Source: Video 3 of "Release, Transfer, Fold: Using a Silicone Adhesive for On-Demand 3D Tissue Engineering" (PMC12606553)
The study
The authors grow primary human lung cells on flat, flexible, double-sided silicone adhesive film, then fold, roll or transfer the film to make 3D tissue shapes. Here, small airway epithelial cells from a donor were cultured on collagen IV-coated rectangular sheets, kept submerged for 17 days in differentiation medium, then rolled by hand into a tube with the cells on the inside. Tubes were made at 1.5 mm or 2.5 mm diameter; which one is shown is not stated.

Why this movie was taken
It is a live close-up of the epithelium after rolling. The single green channel is fluorescent tomato (Lycopersicon esculentum) lectin, used in the paper as a live stain for cilia. No treatment is mentioned. One panel, 210 frames; the paper describes the recording as real-time, but the frame interval is not given and no clock is printed. Scale bar 20 µm.

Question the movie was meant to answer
What is the state of the lectin-stained cell surface after the sheet is rolled into a tube, and is there any movement there?

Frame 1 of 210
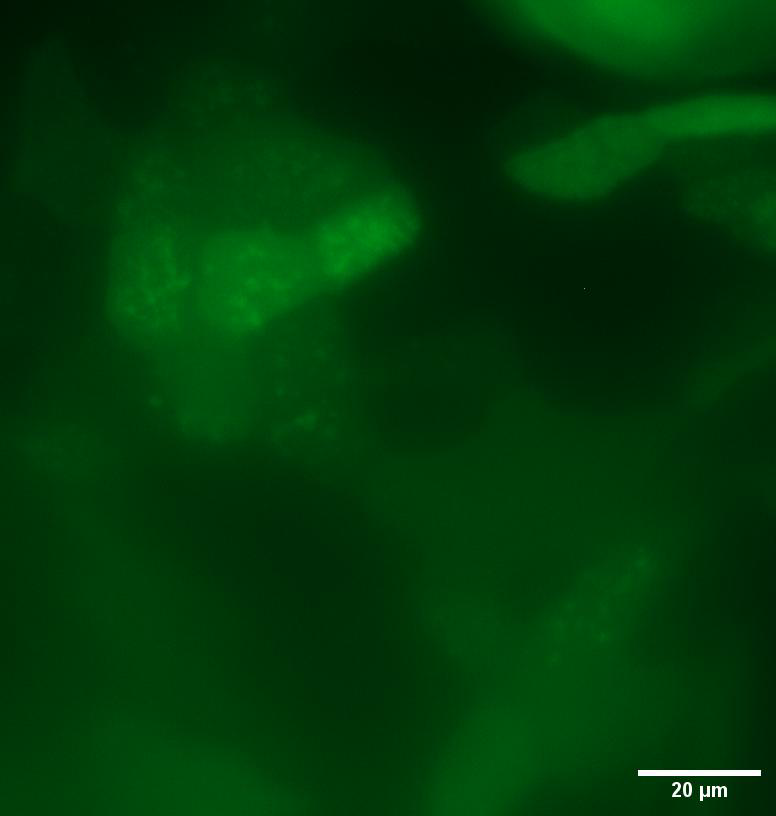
The small airway lining in this rolled tube is a mosaic of cells, with some lectin-rich apical surfaces beside neighbours that bind little. In such an epithelium, basal cells renew the sheet, secretory cells supply mucus and protective proteins, and multiciliated cells each carry a hundred or more motile cilia, driven by dynein and typically beating around 10 times a second to move mucus. Tomato lectin binds N-acetylglucosamine-rich sugar chains, especially poly-N-acetyllactosamine, so it labels the glycocalyx over cilia but can also mark microvilli, mucins or internalised glycoprotein. The experiment asks whether this surface survives rolling and still moves.

The cells have kept close contacts here: a cluster roughly 50 µm across contains adjoining, sharply bounded cells about 12–18 µm wide, and three of them bind the most lectin. Their label is grainy, with bright puncta and short streaks, which fits ciliary tufts seen nearly end-on, though microvilli or endocytic vesicles could look similar. A fainter speckled cell lies apart from the cluster, while the smooth, elongated bright bodies nearby are probably cells or folds seen obliquely or out of focus on the curved wall. Patchy labelling suggests uneven differentiation after 17 submerged days, but uneven focus contributes. One frame cannot show beating.

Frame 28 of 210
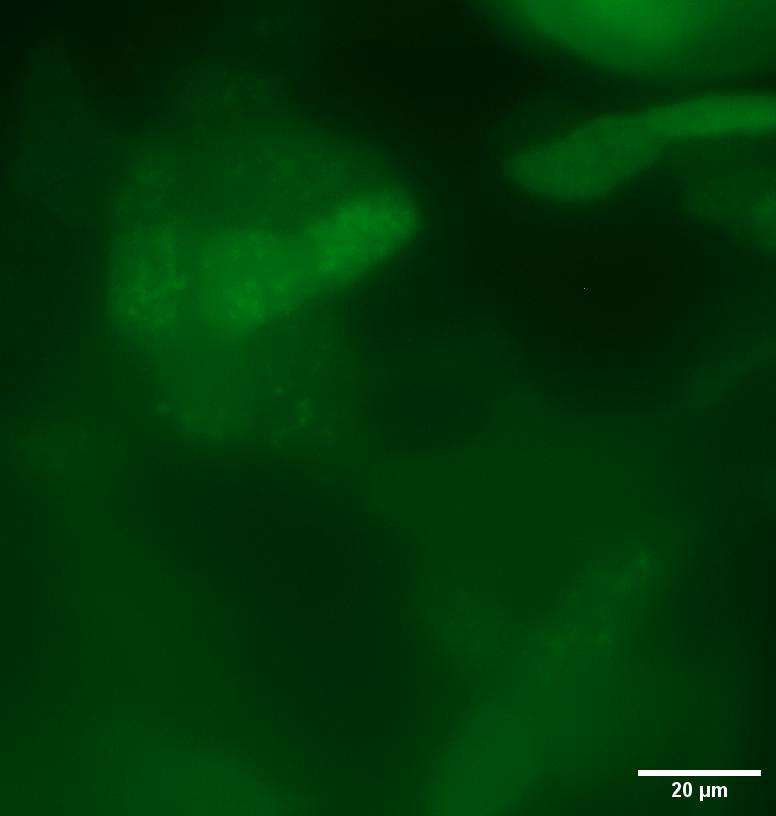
The lectin-rich surfaces are moving while the cells beneath them hold still, which is what beating cilia anchored in fixed cells would do. In the leftmost bright cell, the label shifts between upright streaks (frames 1, 19 and 28) and a ring (5 and 23), repeating about every six to seven frames. The right-hand cell's label leans over the middle cell and draws back about every five frames, and the middle cell's puncta rearrange about every four. Patches on the dimmer cells around them, and on the cell lying apart, move too, so motility is not confined to the brightest surfaces.

Below the middle cell, a thin filament roughly 8 µm long trails from a bright base. It is straight at frames 22–23 and hooked sideways at 9, 12 and 28, its tip sweeping about 5 µm. That shape fits one long cilium or a small bundle.

This return to earlier arrangements favours cilia over endocytic vesicles, which would not normally retrace their positions. Probably dynein slides the microtubule doublets and bends each cilium about its basal body. Neighbours cycling at different rates make it unlikely that one cell simply sways the others, although the filament could bend passively. Without a frame interval, and with beats possibly faster than the sampling, true frequency cannot be determined.

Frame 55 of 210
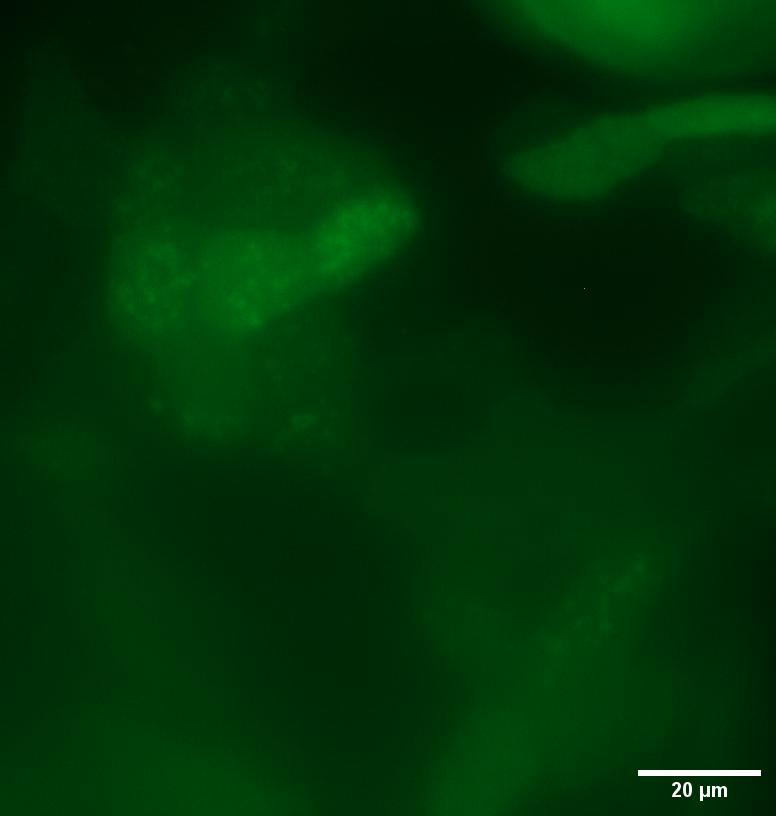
The cilia-like surfaces keep cycling through the same positions, so this looks like sustained beating rather than a brief jolt left over from handling. In the leftmost cell, the upright streaks of frame 28 give way to a ring at 33, return at 41, then become a ring at 46, streaks at 50 and more ring-like again at 55, still repeating about every six frames. Cilia probably appear as streaks when bent sideways and as dots when they point toward the viewer.

The right-hand cell's lectin-rich surface also sweeps back and forth. It leans over the middle cell at frames 32–33, 38–42, 46–47 and 51–53, and its border clears in between, as at 37, 44 and 55. Those reversals support cilia leaning across a stable junction, not cells merging or migrating. The filament below folds into a flattened hook at 46 without leaving its base.

Motor activity in several neighbours seems likely, because they repeat at different rates; a surface merely rocked by the fluid should follow the rate of whatever drives it. Mucus transport cannot be judged, since nothing visibly drifts past the cells to report flow.

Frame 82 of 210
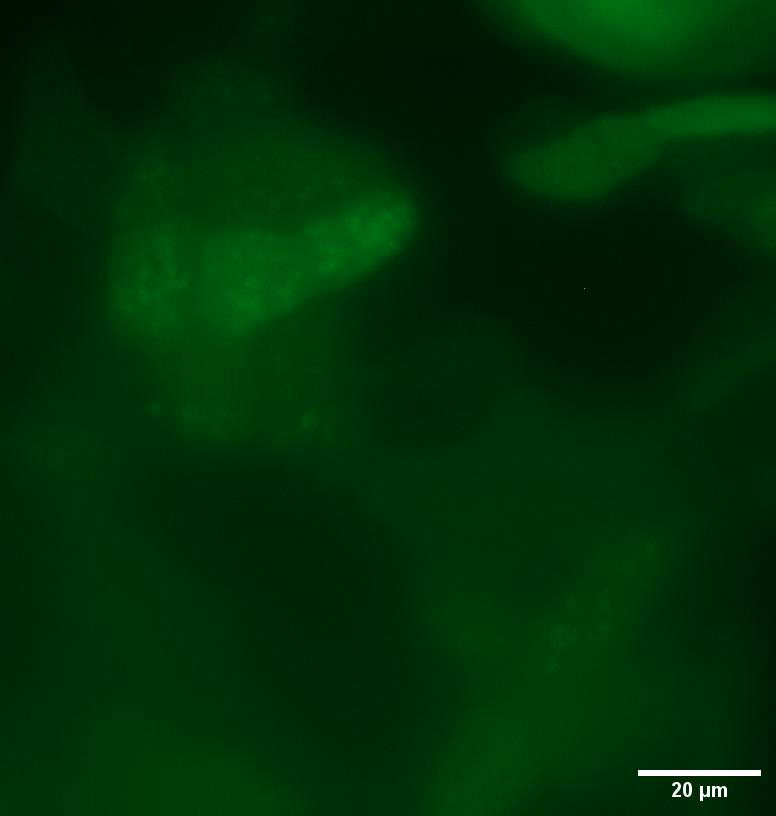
The neighbouring cells keep moving their lectin-coated surfaces, each at its own rate. The leftmost cell shows streaks at frame 59, a ring at 64, streaks at 69, a ring at 73 and streaks at 77, with cycles now shortening from about six frames to five. The right-hand cell's label leans over the middle cell at 57–59, 64–66, 72–74 and 79–82, so its cycles have lengthened to seven or eight frames from about five. A single push from fluid or a shift of the tube should move them together, so this weakens passive swaying and favours each cell's cilia being driven by their own dynein. The opposite trends need not mean that one cell speeds up while the other slows: when a beat is close to or faster than the sampling, a small change in true rate can make the apparent rhythm either longer or shorter.

The middle cell's label is smoother and makes smaller excursions, but its puncta repeat every three to four frames, the quickest apparent rhythm of the three. It therefore probably carries motile cilia too, perhaps fewer, shorter or seen from another angle. The apart-lying cell's puncta cycle as well, which fits a ciliated surface better than drift through focus. Cell bodies stay anchored throughout.

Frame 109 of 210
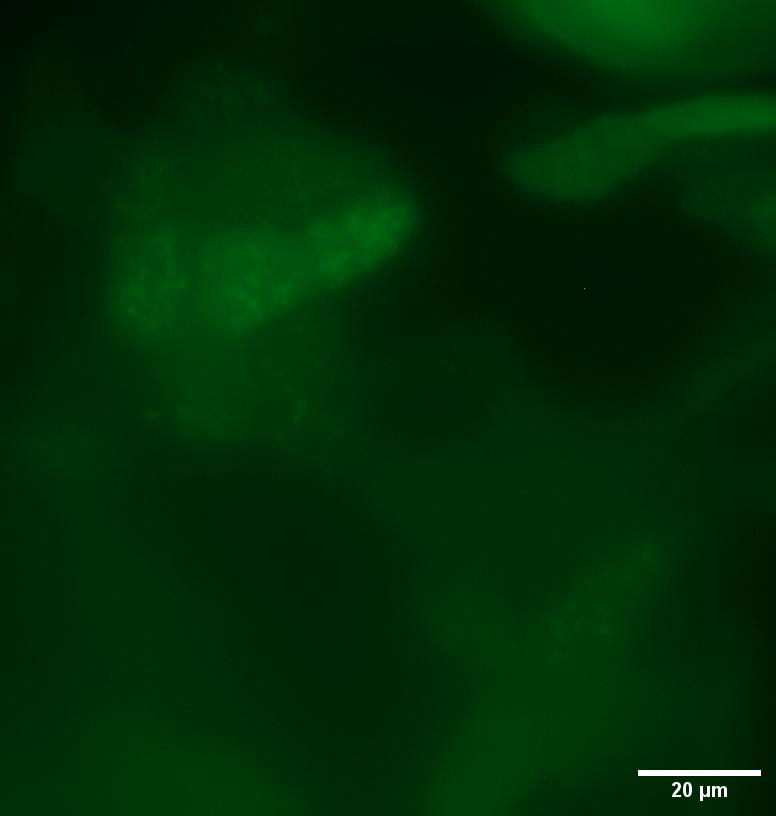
The cilia-like surfaces are still cycling about halfway through the recording, with little loss of range, so the cells are probably still supplying their dyneins with ATP after rolling. The right-hand cell's label leans over the middle cell through frame 86, draws back at 87–91, returns at 92–96, withdraws at 97–104 and reaches over again at 105–109. Its apparent cycle is now about 13 frames, while the leftmost cell's has shortened to under five. The apart-lying cell's rhythm is lengthening alongside the right-hand cell's, although it lies tens of micrometres away, which suggests a change shared across the tissue rather than one cell failing.

The filament below hooks sideways at 91 and 107 and keeps its bright base in the same patch. Such returns suggest elastic structures fixed at their bases, as cilia are by their basal bodies, rather than loose mucus or travelling vesicles.

The middle cell's puncta continue their quick, small rearrangements, in keeping with motile cilia there. Lectin can cross-link sugar chains, but it has evidently not immobilised these surfaces. The cell outlines remain in place.

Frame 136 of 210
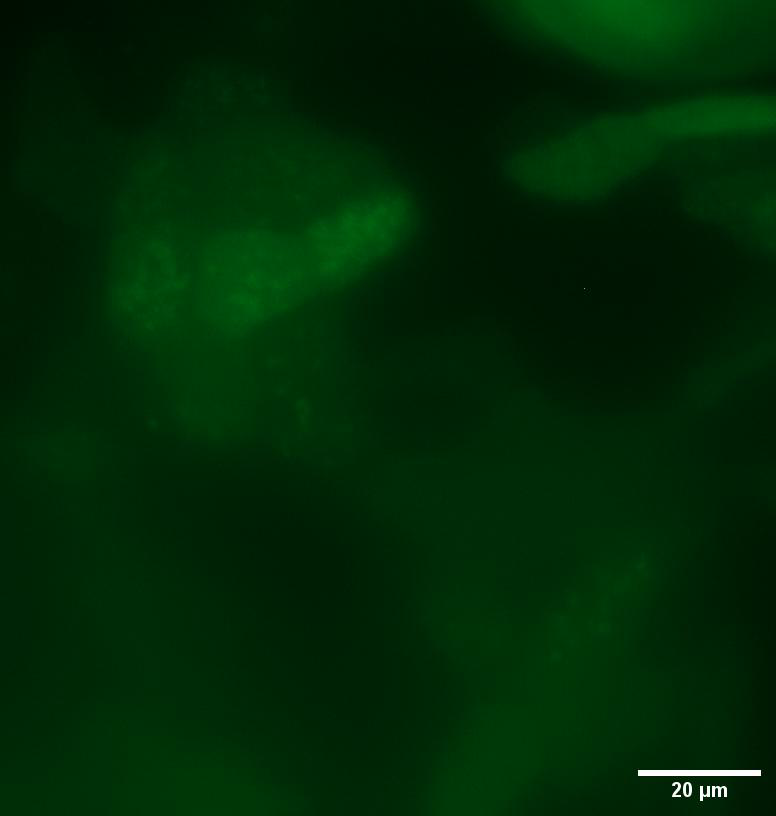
The right-hand cell's cilia-like surface is still reversing direction, but its apparent rhythm continues to stretch. Its label draws back at frames 111–117, leans toward the middle cell at 118–129, withdraws at 130–135 and leans over again from 136, so a cycle now spans roughly 16 frames or more against about five at the start. The lengthening is smooth and the sweep keeps most of its width. That would fit genuine slowing, or a fast beat whose rate is drifting close to the sampling rate, as a wheel seems to slow under a strobe.

The leftmost cell still alternates between ring and streaks every four to five frames, slightly quicker than before, and the middle cell about every three. Patches on the dimmer cells bordering the cluster also quicken in appearance, whereas the apart-lying cell's stretch like the right-hand cell's. Opposite apparent trends in different cells are what sampling would produce if all the cilia changed rate in the same direction, so I favour one shared drift in beat rate.

The filament straightens at 111–113 and 131. The lectin signal is weaker across the whole field, probably from bleaching rather than shedding of glycocalyx. The junctions and cell outlines hold, so the rolled epithelium still anchors these moving surfaces.

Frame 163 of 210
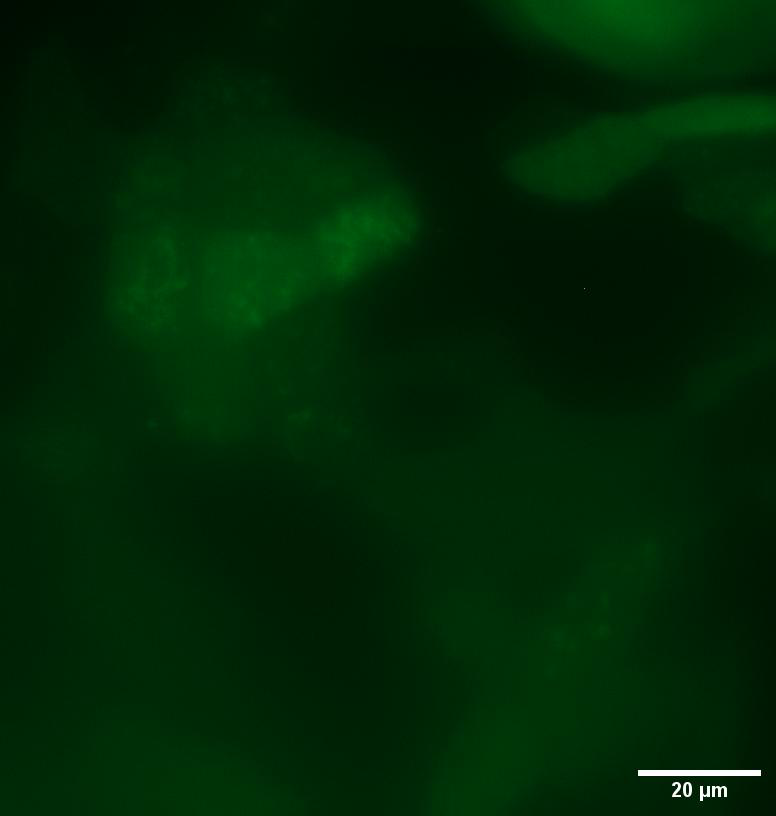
The cilia-like surfaces are still moving, and their apparent rhythms keep diverging. The right-hand cell's label stays over the middle cell through frame 156, apart from a partial withdrawal at 141–144, and sits back by a micron or two at 158–163. The leftmost cell meanwhile passes from ring to streaks and back about every four frames. The two cells therefore share no rhythm, so neither simply drives the other, although weak coupling through the fluid cannot be excluded.

The label across most of the right-hand cell's apical surface shares one rate, so its many cilia probably beat together. The leftmost and middle cells each contain patches with slightly different rates, as if groups of their cilia were less tightly coupled. In paired algal flagella, fluid coupling can lock rates that differ by as much as 10% at close spacing and fails farther apart (PMC4113993). These airway cells, despite touching, evidently do not lock to one another.

The filament straightens at 154 and hooks sideways at 158 within the same patch, so it still seems anchored. Junctions hold, and motility shows no obvious loss of range.

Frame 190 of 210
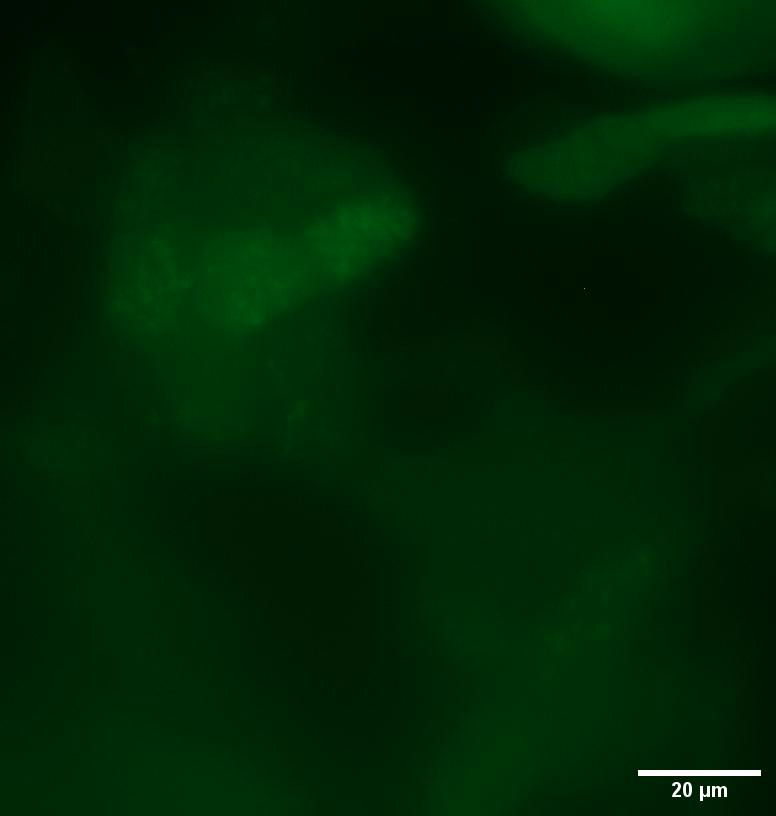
The cilia-like surfaces are still moving near the end of the recording, so these cells probably still have the ATP and intact axonemes to drive them. The right-hand cell's label mostly sits back through frame 179, with only a slight return around 168, then reaches over the middle cell from 180 to 190. Its pattern now changes so gradually that a cycle takes 25 frames or more, yet the range of movement is largely kept. A failing axoneme would more often lose amplitude as it slowed, so this gradual change may instead be a fast beat seen almost in step with the sampling. The apart-lying cell's puncta show the same stretched rhythm.

The leftmost cell continues to alternate between ring and streaks nearly every four frames, and the middle cell every three. At 190 the leftmost cell's upright label is fainter but still present, within a cycle that had shown rings and streaks just before; this is a phase of its motion plus bleaching, not ciliary loss.

The filament below straightens at 167 and 190 and shortens at 172 and 185, as a structure held by its base would. Cell outlines still hold.

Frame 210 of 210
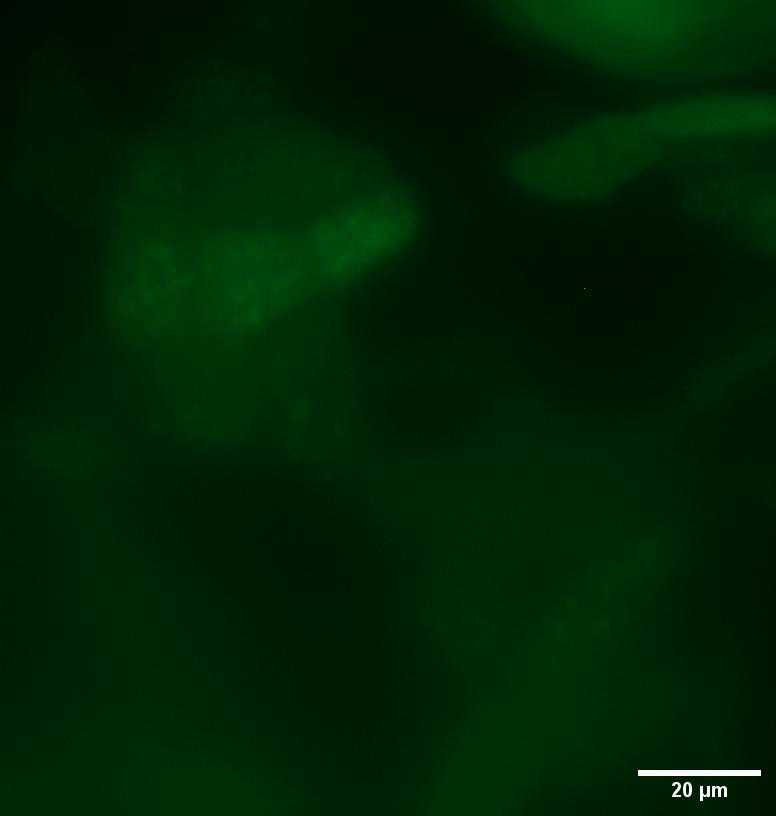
The cilia-like surfaces are still moving when the recording ends, each returning to arrangements seen before. The leftmost cell shows upright streaks at frame 193, a ring at 200, streaks at 203–207 with a brief ring between, and a ring at 210, in keeping with its quick apparent cycle. The right-hand cell's label withdraws at 195–206, leans over the middle cell at 207–209 and is drawing back at 210, so the two neighbours show no fixed phase relationship. The filament below hooks at 192 and stands straight at 210, still fixed at its base.

The simplest reading is that multiciliated cells survived rolling with working dynein motors, firmly anchored basal bodies and intact cell contacts. Rates that differ between touching cells make passive rocking a poor explanation for most of them, though the filament could still be bent by the fluid.

Over the whole recording the apparent rhythm lengthened in the right-hand and apart-lying cells and shortened in the leftmost, middle and bordering cells. One shared slowing of about 15%, seen through sampling slower than the fastest beats, would explain all of these trends; a shared quickening or a drifting frame interval fits less simply but is not excluded. The absolute beat frequency and mucus transport remain unmeasured. The apart-lying cell's label has faded in the same proportion as the rest of the field, by about 40%, as bleaching would do.

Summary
Small airway epithelium clears mucus with multiciliated cells. Dynein bends each cilium about an anchored basal body, and junctions hold the cell sheet steady beneath. In this rolled tube, tomato lectin marks a mosaic: three strongly labelled neighbours, dimmer cells around them and a speckled cell set apart.

From the first frames, all of these carried moving patches while cell outlines stayed fixed. The leftmost cell switched between streaks and a ring, first about every six to seven frames and finally nearer four. The middle cell's smaller excursions went from about four frames to three. The right-hand cell's label leaned over the middle cell and drew back about every five frames at first, then about every 13 near frame 100 and more than 20 by frame 180. A filament roughly 8 µm long below the middle cell straightened and hooked about a fixed base. The sweeps kept most of their range. Opposite apparent trends are best explained by one shared slowing of about 15% in beats that outpace the sampling, although a shared quickening or a drifting frame interval is possible. Lectin signal fell by about 40% across labelled and smooth regions alike, most simply through bleaching.

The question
The movie answers most of it. After rolling, the lectin-stained surface remains patchy and granular, on neighbouring cells that keep their outlines and contacts (frames 1 and 210). It also moves rhythmically, in the brightest cells, in dimmer bordering cells and in the cell lying apart. Fixed outlines argue against whole-tube drift, and different rates in touching cells argue against passive rocking by a common flow. Active ciliary beating is the best explanation. Most cilia are seen as tufts; only the filament may be a single cilium or small bundle. Beat frequency in hertz, mucus transport and any change caused by rolling remain unanswered, because there is no frame interval, flow tracer or flat-sheet comparison.

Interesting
1. Adjacent cells do not lock to a common rhythm, although most of the right-hand cell's surface shares one rate. Cilia may be coupled within a cell but too weakly between cells, or poorly aligned after submerged culture. The difference in apparent rates is clear; its cause is not. High-speed imaging with per-cell phase maps, plus basal-foot staining for ciliary orientation, would test this.

2. Apparent rhythms drift during the recording in every clearly cycling patch. A shared slowing could come from illumination damage, cooling or falling ATP; airway cilia are known to beat more slowly when cooled (PMC4199259). In the study's two wider-field tube recordings most moving patches measured also drift slightly downward, which favours slowing. Time-stamped imaging at several hundred frames per second, with temperature logging and a low-light control, would separate these.

3. Lectin labelling differs strongly between neighbours, and the middle cell's label is smoother, yet it moves as well. Weak labelling therefore does not mean immotile; it could reflect fewer cilia, a different glycocalyx or focus on the curved wall. Acetylated tubulin, FOXJ1 and MUC5AC or SCGB1A1 staining of the same cells, with confocal stacks, would separate these.

4. The filament moves more irregularly than the tufts around it. It may be a long, isolated cilium on a cell still differentiating, or a passive structure bent by the flow its neighbours make. I favour a cilium only weakly. Local dynein inhibition, or high-speed imaging with tracer beads, could distinguish self-driven from flow-driven movement.

